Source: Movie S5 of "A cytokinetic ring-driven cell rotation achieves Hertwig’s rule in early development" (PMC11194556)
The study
The authors ask how the division axis is oriented relative to cell shape in early C. elegans embryos, mainly in AB, the anterior cell of the two-cell embryo (the other is P1), by changing forces on the spindle and cortex. LIN-5/NuMA is a dynein-associated protein involved in cortical pulling on astral microtubules.

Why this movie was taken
To check LIN-5 distribution in controls and with an optogenetic tool. Spinning-disc imaging of endogenously tagged LIN-5::ePDZ::mCherry, shown in inverted grey (darker = more signal). Columns: left, control chosen for initial long-axis spindle alignment; middle, control chosen for initial short-axis alignment; right, opto-lin-5, in which blue light is used to make LIN-5::ePDZ bind a membrane-anchored LOV2 domain. Top row: midplanes; bottom row: cortical planes. The first opto-lin-5 frame precedes global blue light; later frames follow it. 16 frames, about 10 s apart; printed clocks run 00:00 to 02:30 (controls) and -00:10 to 02:20 (opto-lin-5). Scale bars 10 µm. Cells are not labelled; the larger left cell is presumably AB.

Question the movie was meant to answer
Where is LIN-5 during AB division, and does its distribution differ between the controls and with blue light in opto-lin-5?

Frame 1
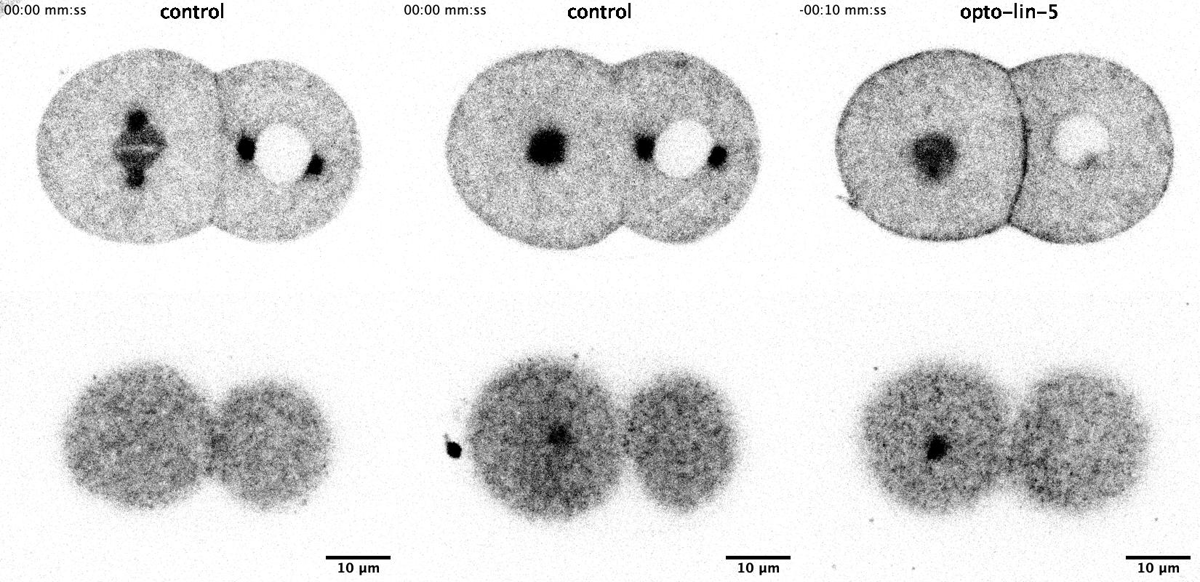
In this two-cell *C. elegans* embryo, AB (presumably the larger cell) is dividing ahead of P1. Dynein anchored at the cortex by the Gα–GPR-1/2–LIN-5 complex is known to pull on astral microtubules and so position and turn the spindle, while LIN-5 also gathers on spindle microtubules and poles. The experiment compares this distribution between spindle orientations, then asks what changes when light recruits LIN-5 to the membrane.

AB in the left control is at about metaphase: LIN-5 marks two poles and the spindle between them, leaving a pale line where the chromosomes are aligned. This spindle lies in the imaging plane, across the AB–P1 axis. In the middle control, a single compact mass at the midplane and a fainter spot in the cortical plane indicate a spindle seen nearly end-on, probably along an axis shortened by mounting. The opto-lin-5 AB spindle seems similarly tilted, with a strong focus, probably a pole, near the cortical plane. P1 still excludes LIN-5 from an intact nucleus, flanked by centrosomes in both controls.

Control cortices carry little LIN-5 above cytoplasm. The opto-lin-5 embryo already shows enrichment at the cortex and especially the AB–P1 contact before global illumination, possibly from dark-state LOV2 binding or stray light.

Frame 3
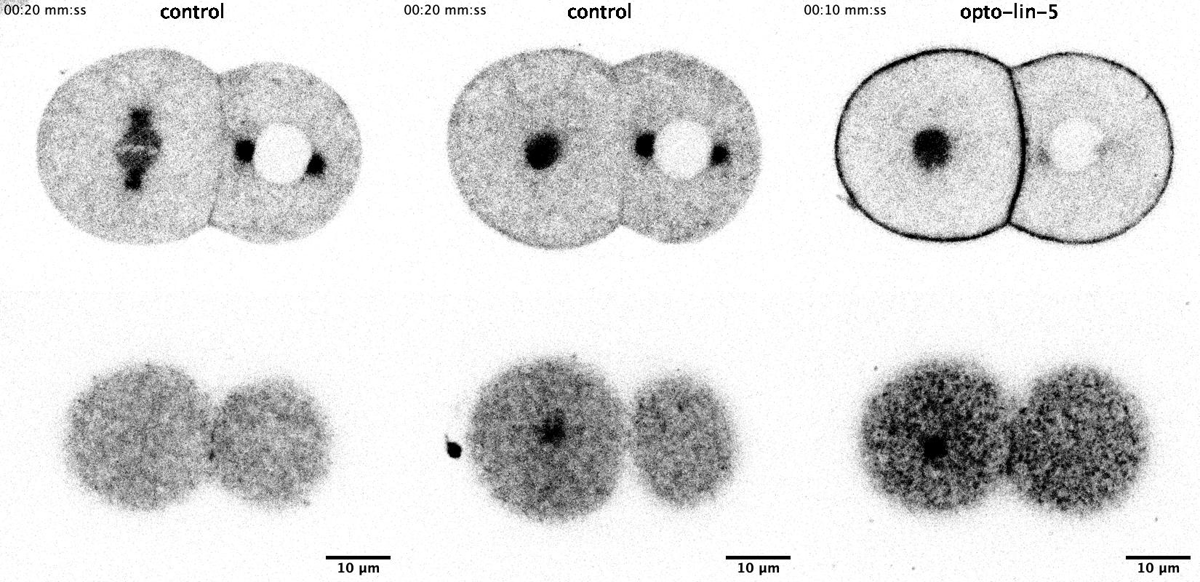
Blue light has moved LIN-5 from the cytoplasm to the membrane throughout the opto-lin-5 embryo. Both AB and P1 are outlined at the first illuminated time point, and by 00:10 the rim is stronger while their cytoplasm has lost roughly half its signal. Such speed fits LOV2 opening and capturing freely diffusing LIN-5::ePDZ, without the usual Gα–GPR-1/2 anchor. Recruitment runs all around each cell, a little stronger on AB than on P1, with dense small clusters across the cortical plane. The AB–P1 contact is darkest, at least partly because two membranes meet there.

AB's spindle keeps a strong LIN-5 pool, so this fraction is probably bound and exchanges slowly. Its midplane mass jumps about 3 µm between 00:00 and 00:10, while the middle control's moves less than 1 µm per interval, and P1's centrosomes change places around the nucleus. In other work, light-recruited LIN-5 sets off large spindle movements within seconds (PMC6214656), so recruited LIN-5 has probably engaged dynein already, although localization itself does not report force.

Both controls retain weak cortical LIN-5. The left AB remains in metaphase; the middle spindle looks slightly more oval, perhaps starting to tilt.

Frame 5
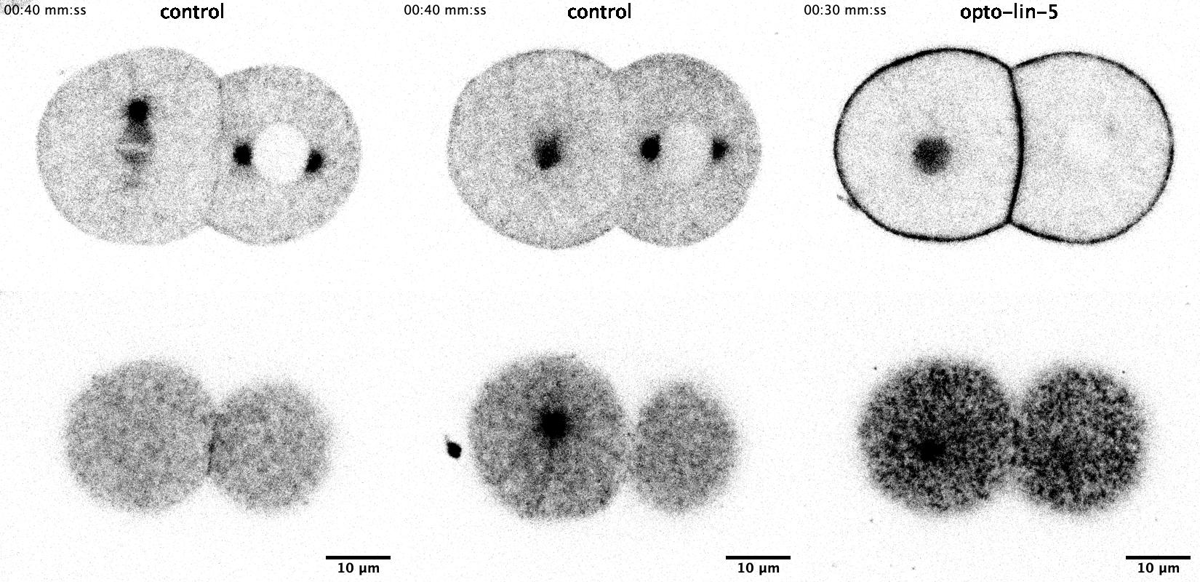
The membrane pool of LIN-5 in the opto-lin-5 embryo now appears to be mechanically active. AB's spindle pole near the cortical plane shifts 3–4 µm to one side by 00:20, then swings back by 00:30, and a P1 centrosome enters the midplane and leaves it again within about 10 s, with the pale nucleus almost vanishing. Such large, reversing movements, not matched by P1 in either control, suggest recruited LIN-5 has engaged dynein, which pulls on astral microtubules and rocks both spindle and nucleus–centrosome complex. P1 envelope breakdown could also weaken nuclear exclusion, but would not explain the centrosome's passage.

Control spindles also move without strong cortical LIN-5. In the left AB, one pole fades while the other stays sharp, so the spindle is probably tilting slightly out of plane; its chromosomes still leave one pale line, so it remains in metaphase. In the middle AB, the near pole strengthens at the cortical plane, with faint astral rays, as the midplane mass shrinks, consistent with spindle movement or elongation toward that cortex. Middle P1's nuclear exclusion is weakening, perhaps as its envelope opens.

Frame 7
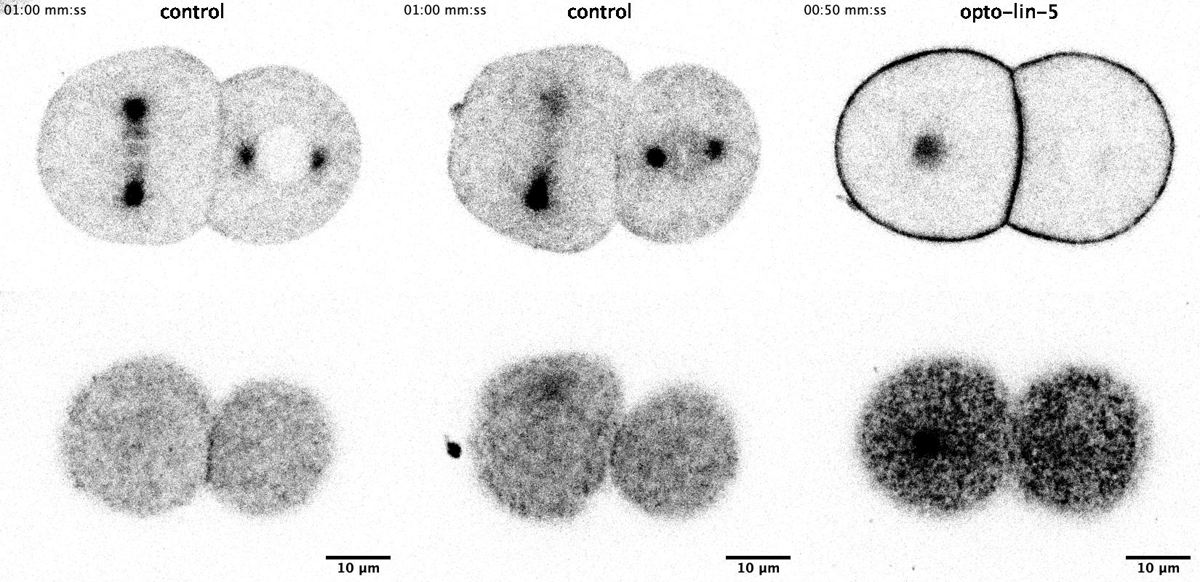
The middle AB is turning its division axis from its short axis toward a longer one, and does so in anaphase. Its spindle, seen end-on at 00:40, is oblique by 00:50 and shows both poles in the midplane by 01:00, about 14 µm apart, while the pole near the cortical plane slides sideways and fades. AB bulges at the same time, and a small body on its anterior surface comes into the midplane, so surface and spindle may be rotating together. The control cortex has not visibly gained LIN-5, so strong recruitment is apparently unnecessary, although small amounts could still pull. An early cytokinetic ring working against compression could also turn the cell, but this marker does not show the ring.

The left AB, already aligned, enters anaphase: two pale gaps appear at 00:50 and move apart as its poles separate. Middle P1 has lost nuclear exclusion and gained LIN-5 between its centrosomes, consistent with envelope breakdown and spindle assembly.

In opto-lin-5, AB's spindle stays nearly end-on. Its near pole again shifts about 3 µm and returns, so rocking continues without realignment. P1's nucleus and centrosomes reappear at 00:40 and leave by 00:50, through tilting or an opening envelope.

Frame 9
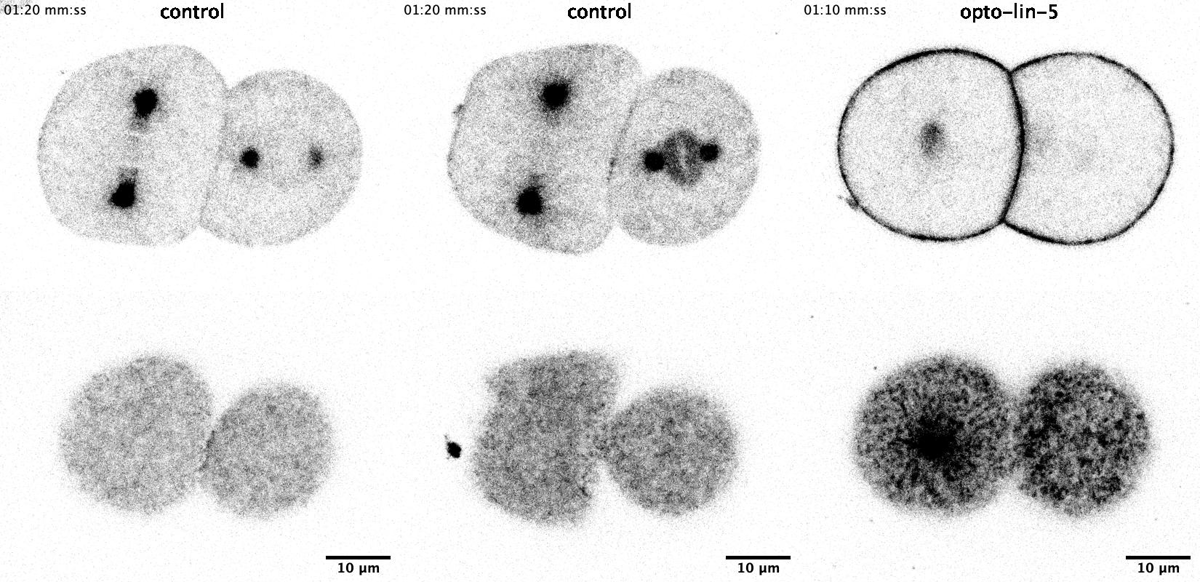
The middle AB has completed its turn: its spindle now lies in the midplane, with both poles sharp and about 16.5 µm apart by 01:20 as the LIN-5 between them thins, consistent with late anaphase. AB's near-surface outline becomes notched at two places, one on its anterior flank and one beside P1, on opposite sides of the cell and along a line oblique to the spindle's apparent equator. Contractility is probably reshaping or rotating the cell, perhaps as a furrow begins. LIN-5 at the cortex stays weak, with only a faint trace at the AB–P1 contact.

The left AB elongates its spindle and skews it by some 12° as the cell outline becomes lopsided, so an aligned spindle also rotates; chiral cortical flows, known to skew AB spindles (PMC7394549), could contribute. Left P1 loses nuclear exclusion, and middle P1 loads LIN-5 onto a spindle flanking an unlabelled chromosome plate, now about metaphase.

In opto-lin-5, the membrane pool persists and AB remains nearly end-on. Its near pole expands into a radial aster as the midplane signal weakens, suggesting anaphase elongation toward the cortex, probably pulled by recruited LIN-5. P1's centrosomes reappear briefly at 01:00 without a clear pale nucleus between them, so rocking continues and the envelope has probably broken down.

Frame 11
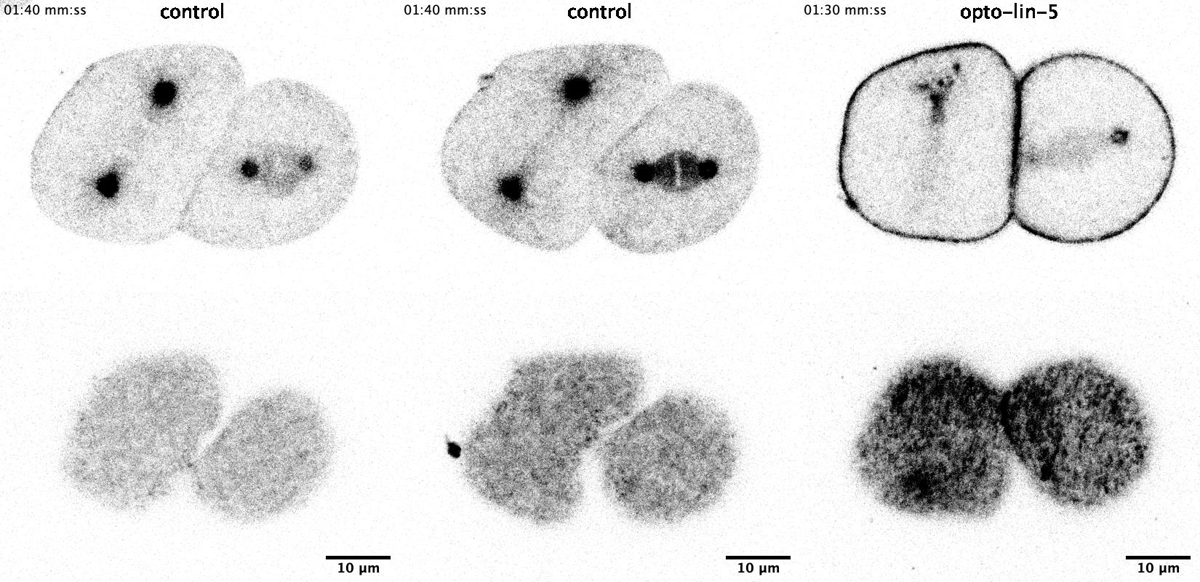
The opto-lin-5 AB is now turning its division axis despite LIN-5 persisting around its whole membrane. Its near pole slides about 3 µm per 10 s toward the cell edge and this time does not swing back; by 01:30 the opposite pole enters the midplane, trailing spindle LIN-5. At 01:20 cortical clusters on both AB and P1 streak across the AB–P1 axis, in line with the pole's movement, which suggests that the whole embryo surface is rotating. The near pole heads for the opposite flank from that in the middle control. Broad recruitment therefore does not lock the axis; any delay cannot be judged, because the clocks are not aligned to anaphase. The arriving pole has broken into puncta, unlike the compact control poles; in other work cortical pulling helps fragment late-mitotic centrosomes (PMC5829501), so excess pulling is probable. P1 shows a LIN-5 band ending at one ring-like pole, probably an assembling spindle.

Both control AB spindles skew a further 20° or so within 20 s, with the AB–P1 contact tilting alongside and cortical LIN-5 still faint, which favours whole-cell reshaping by contractility inside the eggshell. The middle AB's deepening indentation facing P1 meets the spindle's equator and now looks like a furrow. Left P1 assembles its spindle; middle P1 tightens its metaphase plate.

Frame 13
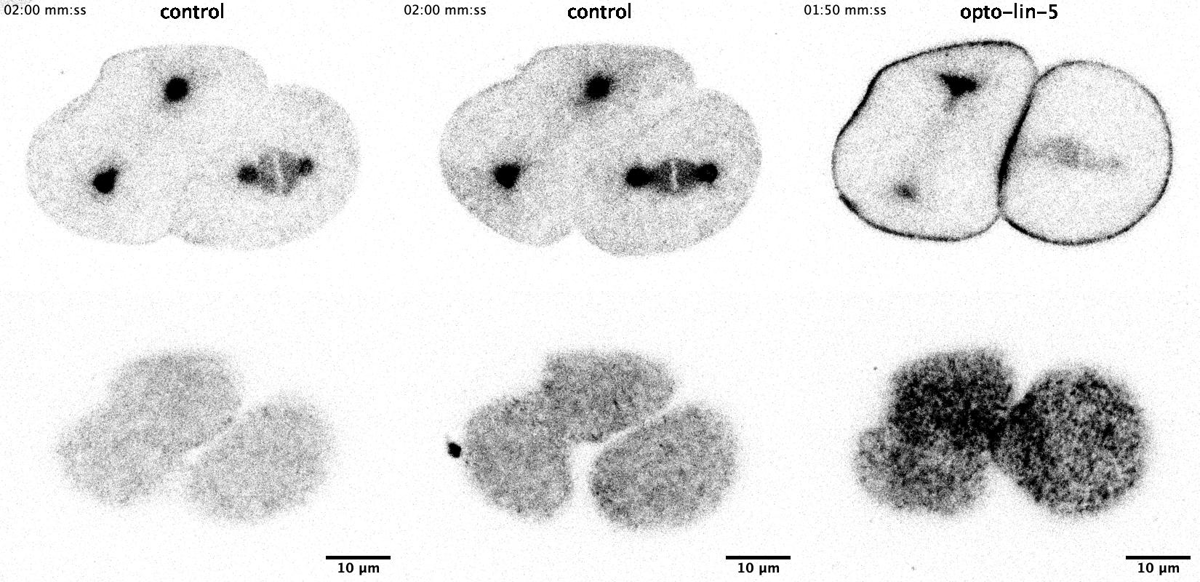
AB is now cleaving in all three embryos. In the controls, the furrow pinches between the separated LIN-5 poles and indents AB opposite P1; in the middle embryo, two daughter lobes are nearly distinct at the cortical plane. Both spindles finish skewing by 01:50, the middle turning about 12° and the left about 6°, then hold their slanted axes while their poles still move slowly apart. Axis rotation thus ends as the furrow deepens. This fits cytokinetic contractility or cortical flow packing cells inside the eggshell, and control cortical LIN-5 shows no gain that would accompany it.

The opto-lin-5 AB completes its turn despite persistent membrane LIN-5: its second pole appears faintly at 01:40 and clearly by 01:50, leaving a slanted axis like the controls'. The puncta have become a broad wedge, which could mean pole flattening by cortical pulling but weakens the case for lasting fragmentation. Cortical LIN-5 differs across the new indentation, perhaps through cortical flow or unequal sampling of the curved surface.

Control P1s remain near metaphase, the middle spindle slightly longer. Opto-lin-5 P1 loses its sharp pole from the midplane, so its spindle is probably still tilting.

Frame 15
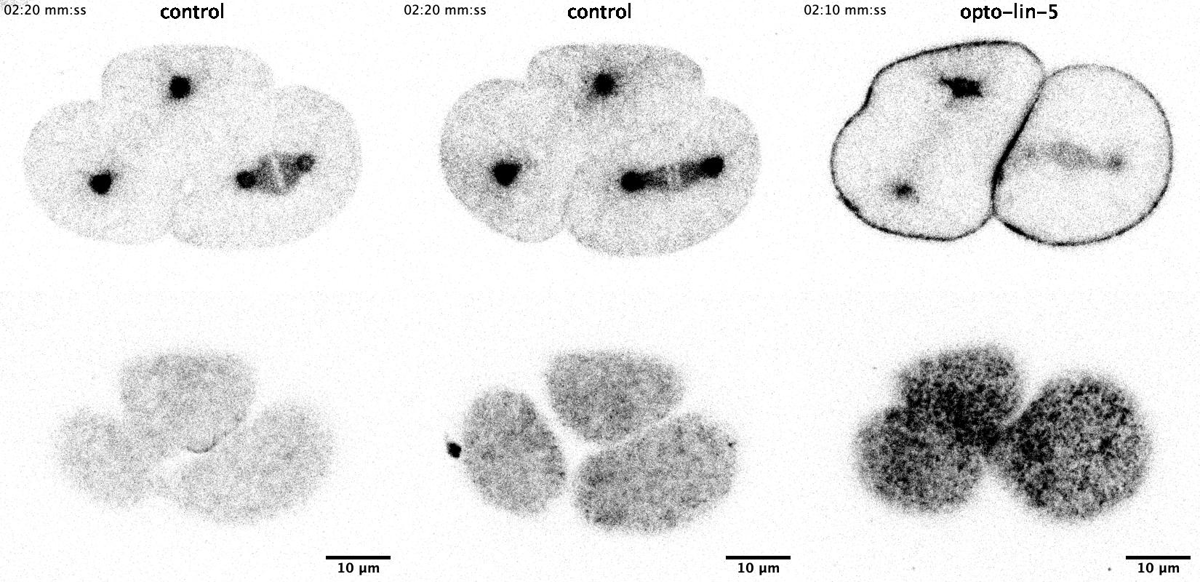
Both control ABs have nearly partitioned their surfaces, and P1 now follows: the middle P1 enters anaphase, its poles moving roughly 2 µm farther apart and two pale gaps replacing the single plate as the spindle tilts. Left P1's spindle also tilts but keeps its length and plate, so it is still in metaphase. Control cortical LIN-5 remains weak, apart from a thin curved line where an AB daughter meets P1, perhaps just membrane seen edge-on.

The opto-lin-5 AB holds its new axis while a shallower, one-sided furrow ingresses. Its pole stays broad, supporting continued cortical pulling. The LIN-5 difference across the furrow is fading, which favours surface curvature or transient flow over lasting asymmetry.

P1's spindle there swings roughly 20° one way by 02:00 and back by 02:10, unlike the steady control tilt, so rocking persists into mitosis. It carries little LIN-5, probably because the membrane captured the pool before it assembled, though focus may contribute.

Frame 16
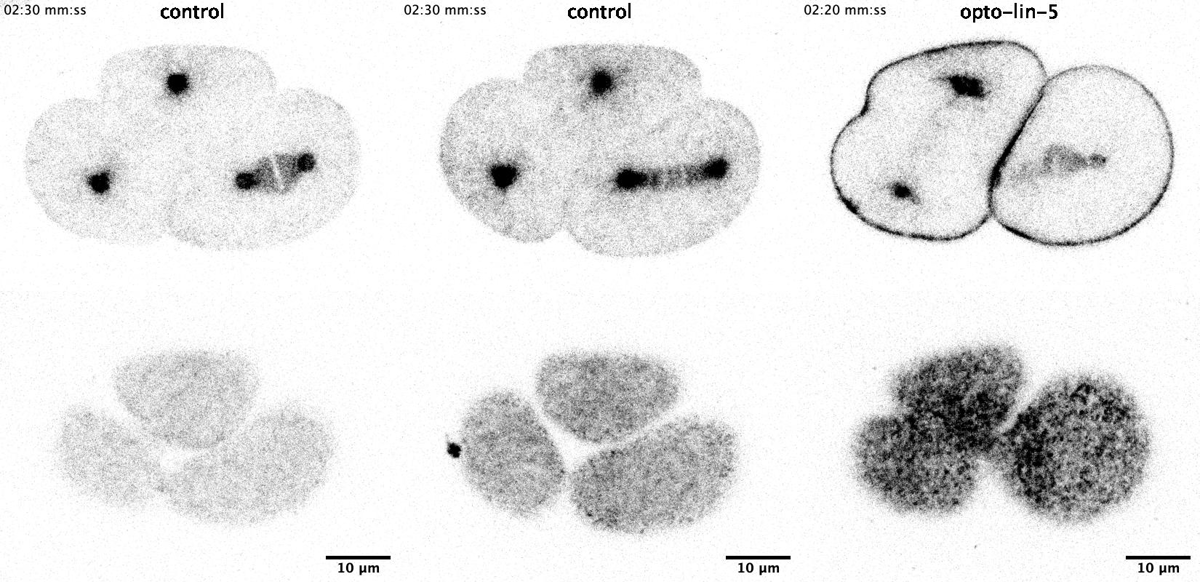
P1's spindles are the most active structures as the recording ends, because AB's axes have settled. The middle P1 elongates its spindle about another 1 µm, and the LIN-5 between its poles thins into faint bands, supporting anaphase. Left P1 keeps its length and single plate, so it is still in metaphase.

In opto-lin-5, P1's visible pole moves about 3 µm toward AB in 10 s while the far end of the spindle tips the other way. It is still rocking, probably under dynein recruited by membrane LIN-5. AB holds its slanted axis with little further furrowing, whereas the control daughters look separate at the surface.

The left control's curved line has vanished, favouring membrane briefly edge-on over stable LIN-5. Control LIN-5 therefore stays mainly on poles and spindles whichever way AB starts, while light keeps it on the membrane, still about six times the cytoplasm. AB still reached a similar axis in all three embryos, slanted about 45–60° to the embryo's long axis, so realignment tolerates broad cortical LIN-5, though one embryo per condition cannot settle timing.

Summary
LIN-5 marks spindle poles and microtubules, and at the membrane it can couple dynein to astral microtubules, which pull on the spindle. At 00:00 both control ABs are mitotic: the left spindle lies along the midplane, the middle one nearly end-on. The left AB enters anaphase at about 00:50. The middle spindle turns into the midplane at about 00:50–01:00, already elongated to anaphase length, as AB changes outline. Both control spindles then skew, mostly between 01:10 and 01:50, while the AB–P1 contact tilts and AB cleaves, with cortical LIN-5 still weak. Cytokinetic contractility reshaping or rotating AB inside the eggshell probably contributes, but this marker does not show myosin.

In opto-lin-5, the membrane gains LIN-5 at the first illuminated time point and keeps it to 02:20. AB's near pole swings 3–4 µm back and forth and P1's nucleus–centrosome complex rocks, suggesting dynein engagement. AB stays nearly end-on until about 01:10, turns by 01:50 as clusters on both cells streak across the AB–P1 axis, and furrows from one side. P1 follows: in the middle control it is in metaphase by 01:20 and anaphase by 02:20, while left P1 ends in metaphase.

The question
In both controls LIN-5 is mainly on AB's spindle and poles, with a diffuse cytoplasmic pool and only weak cortical signal, at most about 1.3 times the cytoplasm (00:00, 01:20, 02:00). The two controls differ in spindle orientation, with no evident difference in cortical LIN-5. In opto-lin-5, blue light adds a strong, nearly continuous membrane pool in AB and P1, raising the rim from about 1.6 to 5 times the cytoplasm by 00:10 and to 7 or more by 00:40, and depletes the cytoplasm, while AB's spindle keeps LIN-5 (opto clock 00:30, 01:10, 01:50). The contact was already enriched at −00:10. The movie answers clearly for gross distribution, but only partly for subtle cortical asymmetries, because signal is faint and control fluorescence falls by about half over the recording, two planes are sampled and each condition shows one embryo. Localization alone does not measure force.

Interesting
1. AB's pole is broad or broken up in opto-lin-5 from 01:30, while control poles stay compact. Excess cortical pulling may flatten or fragment centrosomes, as normal pulling does late in mitosis (PMC5829501). Confidence is moderate, since tilt could distort it. Image a centriole and a pericentriolar marker in 3D, with and without dynein depletion.

2. P1's spindle swings back and forth and carries little LIN-5 in opto-lin-5. The membrane may capture LIN-5 before P1's spindle assembles, whereas AB's spindle was loaded already. Confidence is high for rocking, lower for depletion, because focus varies. Illuminate at different mitotic stages, quantify whole-spindle LIN-5, and measure its turnover by FRAP.

3. AB reaches a similar slanted axis in all three embryos, although the near pole slides toward opposite flanks in the middle control and opto-lin-5. Whole-cell rotation may set the final axis even with broad membrane LIN-5. In the middle control, a body on AB's surface travels about 10 µm between 01:20 and 01:50, in the same sense as the spindle skews. In the study's companion tubulin recording, an opto-lin-5 spindle turns while one also lacking myosin function (nmy-2(ts)) stays unaligned. Confidence is moderate; directed spindle pulling or chiral cortical flow (PMC7394549) could add to it. Track surface landmarks and myosin alongside the spindle, and change compression or inhibit contractility only after anaphase onset.

